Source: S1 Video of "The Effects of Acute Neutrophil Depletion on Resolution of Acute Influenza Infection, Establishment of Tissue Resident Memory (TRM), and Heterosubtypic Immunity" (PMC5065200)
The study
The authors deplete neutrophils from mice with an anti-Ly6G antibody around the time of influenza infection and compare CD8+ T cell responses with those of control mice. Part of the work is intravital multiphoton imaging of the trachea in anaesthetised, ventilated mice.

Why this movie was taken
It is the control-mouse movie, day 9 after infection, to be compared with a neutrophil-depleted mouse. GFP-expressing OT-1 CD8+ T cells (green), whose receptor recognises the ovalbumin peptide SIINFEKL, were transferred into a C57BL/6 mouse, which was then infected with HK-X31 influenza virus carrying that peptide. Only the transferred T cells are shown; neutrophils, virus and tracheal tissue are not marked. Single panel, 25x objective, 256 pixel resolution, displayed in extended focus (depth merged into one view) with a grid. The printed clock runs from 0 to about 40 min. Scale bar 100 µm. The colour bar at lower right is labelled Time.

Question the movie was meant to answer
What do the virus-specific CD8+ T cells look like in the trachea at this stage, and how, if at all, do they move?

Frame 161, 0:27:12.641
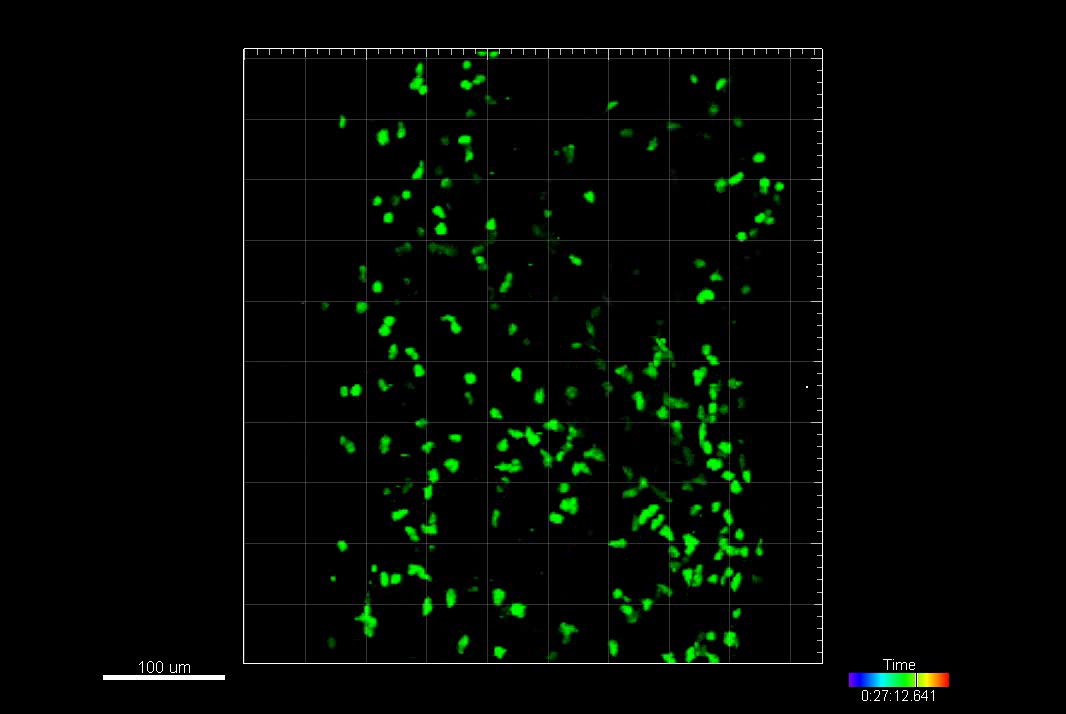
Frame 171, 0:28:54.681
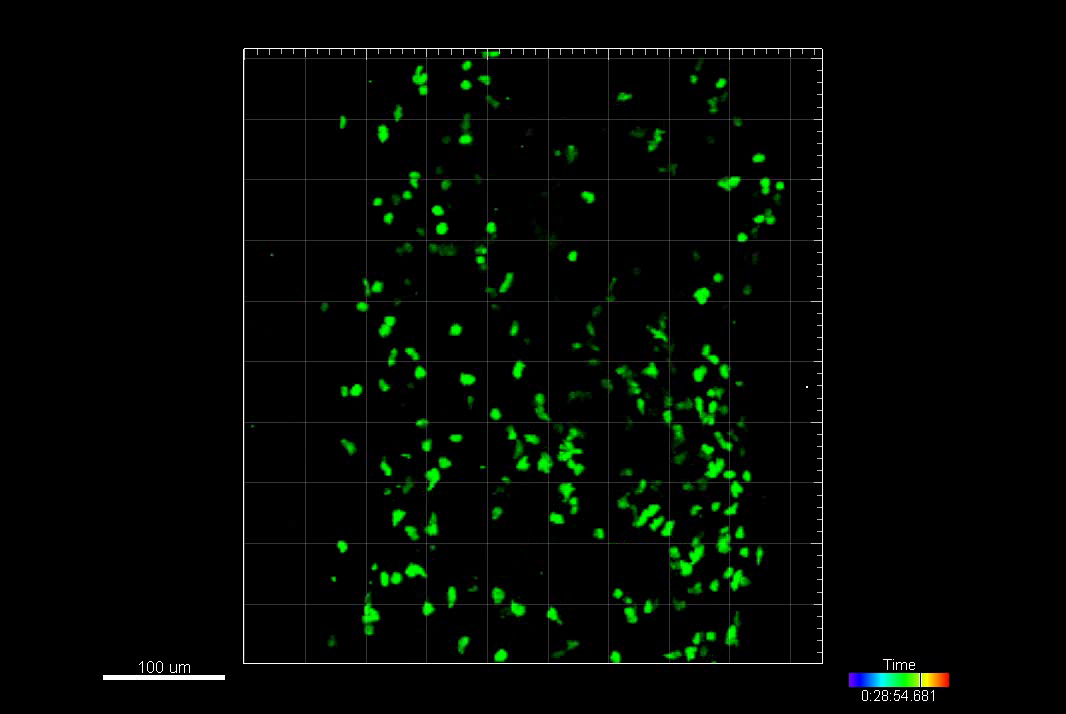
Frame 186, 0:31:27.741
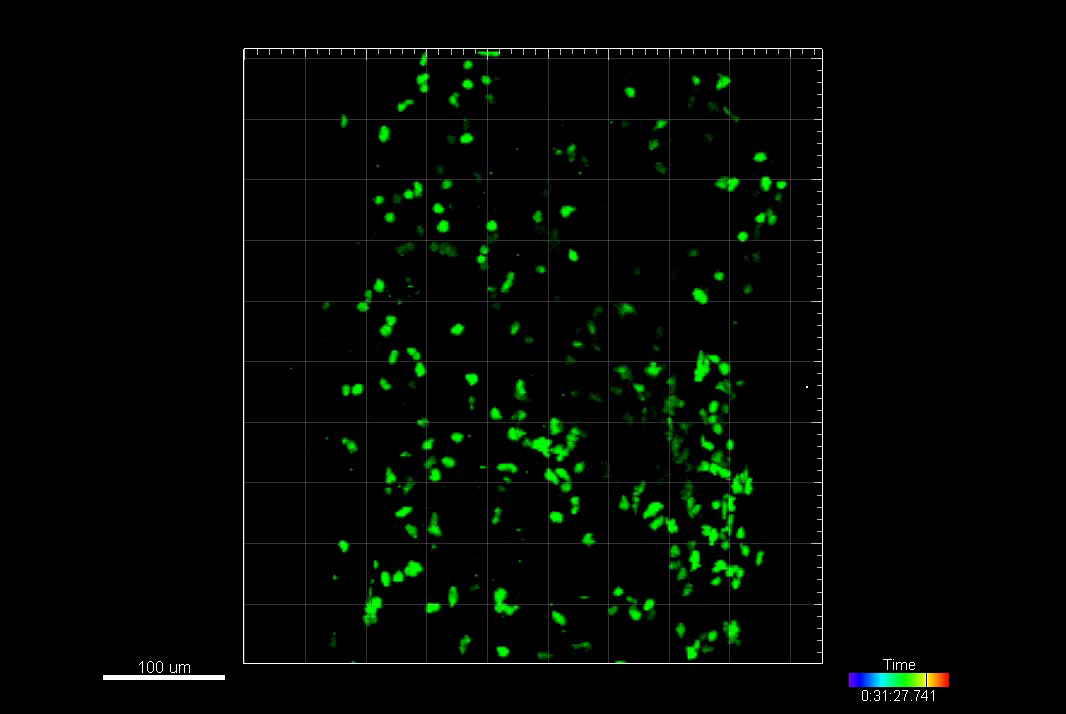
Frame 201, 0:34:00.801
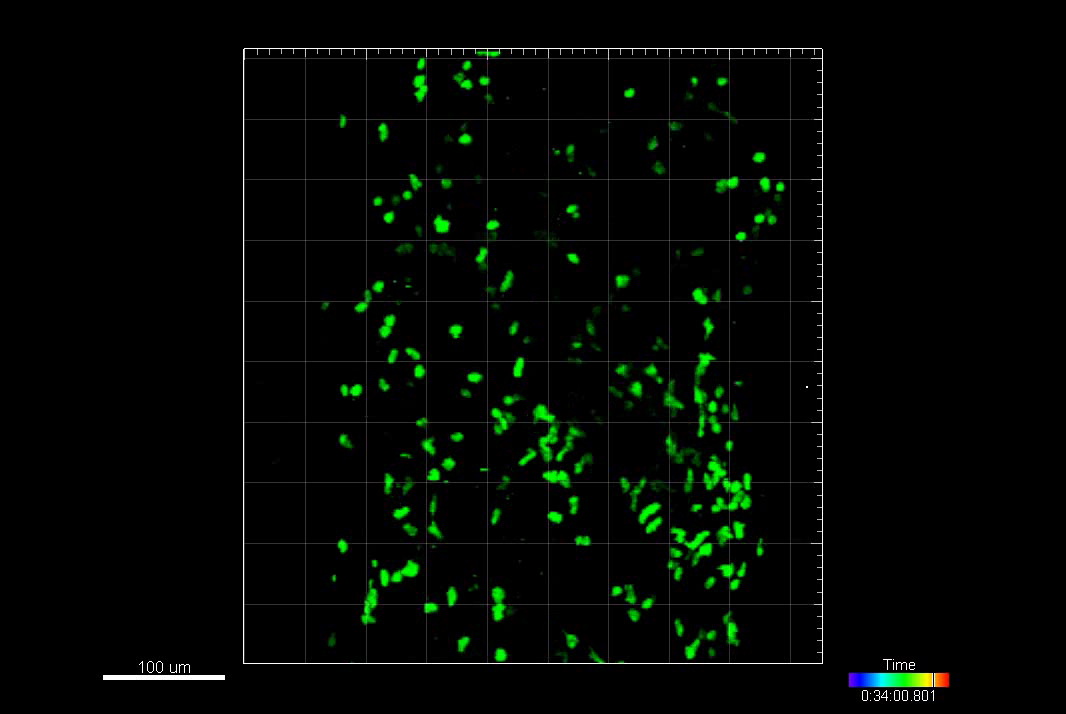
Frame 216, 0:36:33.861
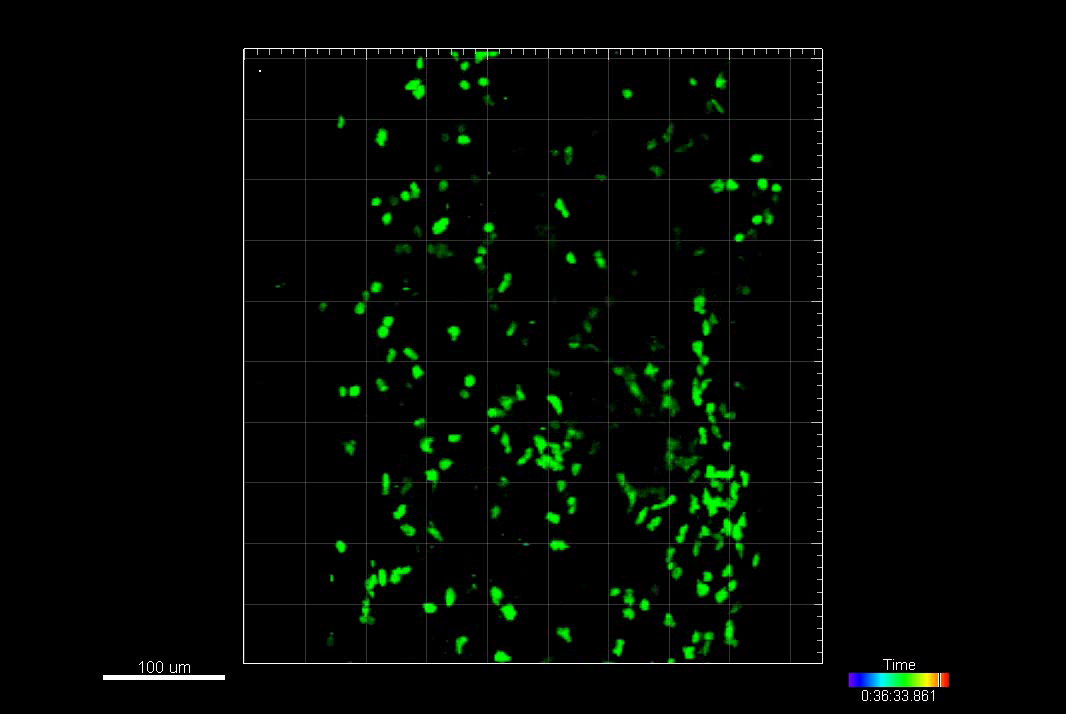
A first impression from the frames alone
A single file of OT-1 cells builds along one axis and grows out of the dense group late in the movie. Seen: around 27 min one elongated profile already lies on this axis. At about 30:47 a bright knot forms there. By 34:00 it has become a strand, and by 36 to 40 min a line of separate compact bodies reaches toward a cell above the group. Gaps open and close, but the axis holds. The file is barely recognisable before about 27 min, so it assembles during imaging. Known: T cells in other tissues crawl along collagen, vessels and stromal networks. Inference: cells may be recruited one after another onto a fixed track (vessel wall, lymphatic, collagen bundle, cartilage edge), or followers may use a path or chemokine trail left by a leader. Reuse of the axis at 27 min favours a track. Neutrophil trails are possible in this control mouse, but nothing here tests them.

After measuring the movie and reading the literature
T cells briefly spread into a line
Near the end of the movie 9-10 virus-specific T cells line up for a few minutes beside the dense group, but the number of cells there does not rise and they enter from both ends and the side, so the line looks like a local rearrangement, although what guides it could not be tested.

Virus-specific CD8 T cells in the day-9 control trachea are parked, rounded cells plus a minority that move quickly over short distances. The question is whether some build a single file that grows out of the dense right-hand group.

Two needed tests cannot be run: the projection hides depth, and no vessel, matrix or neutrophil is labelled. One test went against my own first reading. I had thought most members were already parked on the line, but only 2 of 10 trace back to the start; 8 of 10 have broken or late tracks.

A line is nevertheless there. Frames resolve to 48 time points 51 s apart. From 36.6 min 9-10 bodies lie along a 110-um axis. The share of local cells fitting an 11-um strip rises from 0.56 to 0.77, with p 0.018-0.004 at 36.6-38.3 min, uncorrected. Same-sized boxes elsewhere are aligned at about the chance rate (33 of 1286 box-times); a sustained run occurs in 1 of 62 boxes here, this one, and in 1 of 75 in the depleted mouse. So the line is locally unusual but not beyond what a search of two movies can turn up.

Sustained growth in number fails: the corridor holds 7-12 cells throughout, 7 at the start and 8 at the end. A clump of 4-5 cells spreads along the axis, and an almost empty gap is entered by two climbers at about 8 um/min, one cell descending from above; another cell joins the line from the right. An earlier cell crossed the gap 12-20 um to one side. The first reader is right that cells leave the group along this axis, one after another in two cases; a leader with followers is unlikely, since traffic runs both ways.

Why vertical? Fast moves favour the vertical at the flanks of the depleted movie (0.60 and 0.56, centre 0.31). In this movie the left flank does (0.64), but the right group holding the line does not clearly (0.47, interval 0.36-0.59). Projection of a curved organ would give flank bias; so would real axial structures. The depleted movie has an axial clump with a thin row at its right edge from the start, without late assembly. One mouse per condition cannot test neutrophil trails.

The source paper plots speed, displacement and meandering, not alignment. The laboratory's companion paper already describes arrested day-9 cells beside rapid local movers, close to vessels; guidance by matrix and by neutrophil CXCL12 deposits is reviewed. What is left as new is one transient line.

I commit to local rearrangement at about 65% and a fixed guide at about 27%. The 3D stack with labelled vessels would decide.

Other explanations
(1) Fixed linear guide such as a vessel, matrix bundle or cartilage edge (about 27%; untested). For: two climbers use the same roughly 10-um lane within about 5 min, a third cell descends beside it, an earlier cell crossed the gap, this is the only S1 box with a sustained run. Against: the earlier lane is 12-20 um away, no structure is labelled, and fast motion in the right group is not clearly axial.
(2) Leader-follower or trail laid by the first T cell (about 5%). For: climber C follows A by about 3-4 min, 1 pair. Against: traffic in both directions, side entry, A stops.
(3) Neutrophil-laid trail (about 2%; untestable, neutrophils unlabelled). S2 shows an axial row despite depletion, but it is one mouse and depletion is incomplete.
(4) Drift or depth overlap making the whole effect (about 1%). Drift is about 3 px at most and climbers move 25-43 px; depth overlap may still create apparent contact and cannot be tested.

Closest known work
Nearest, opened at passages: PMC5028057, same laboratory and tracheal system. Day-9 cells mix arrested rounded cells with others in rapid local migration, confined overall; OT-I cells lie close to dextran-labelled vessels; collagen under the epithelium gives no detectable second-harmonic signal. Same: the cell behaviour that makes up the line. Left as new: only the description of one transient axial line; no file is described in the passages read, and its movies and figures were not viewed.
PMC5063845 (review, opened at passages): T cells follow fibrillar matrix in several tissues; neutrophils in influenza-infected trachea leave CXCL12-rich fragments that appear to guide CD8 cells. Differs: here no guide is labelled.
PMC4334969 (abstract only): directional and anisotropic CD8 migration analysis in lymph node.
Searches on titles and abstracts found no direct match for T-cell files here.

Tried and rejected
My earlier claim that most members were long-term residents: rejected, 2 of 10 linked. My earlier use of S2's whole-field bias of 0.38 as evidence against axial motion there: narrowed, because S2's flanks are 0.56-0.60 and its centre 0.31. Low-threshold detection picked up the grid and box border and gave false chains; chain and motion scores were repeated without them. Sustained recruitment: counts do not rise. Whole-field excess of axial chains: not found. S2 left edge as a clean replicate: failed the strip test. Automatic linking broke for the climbers.

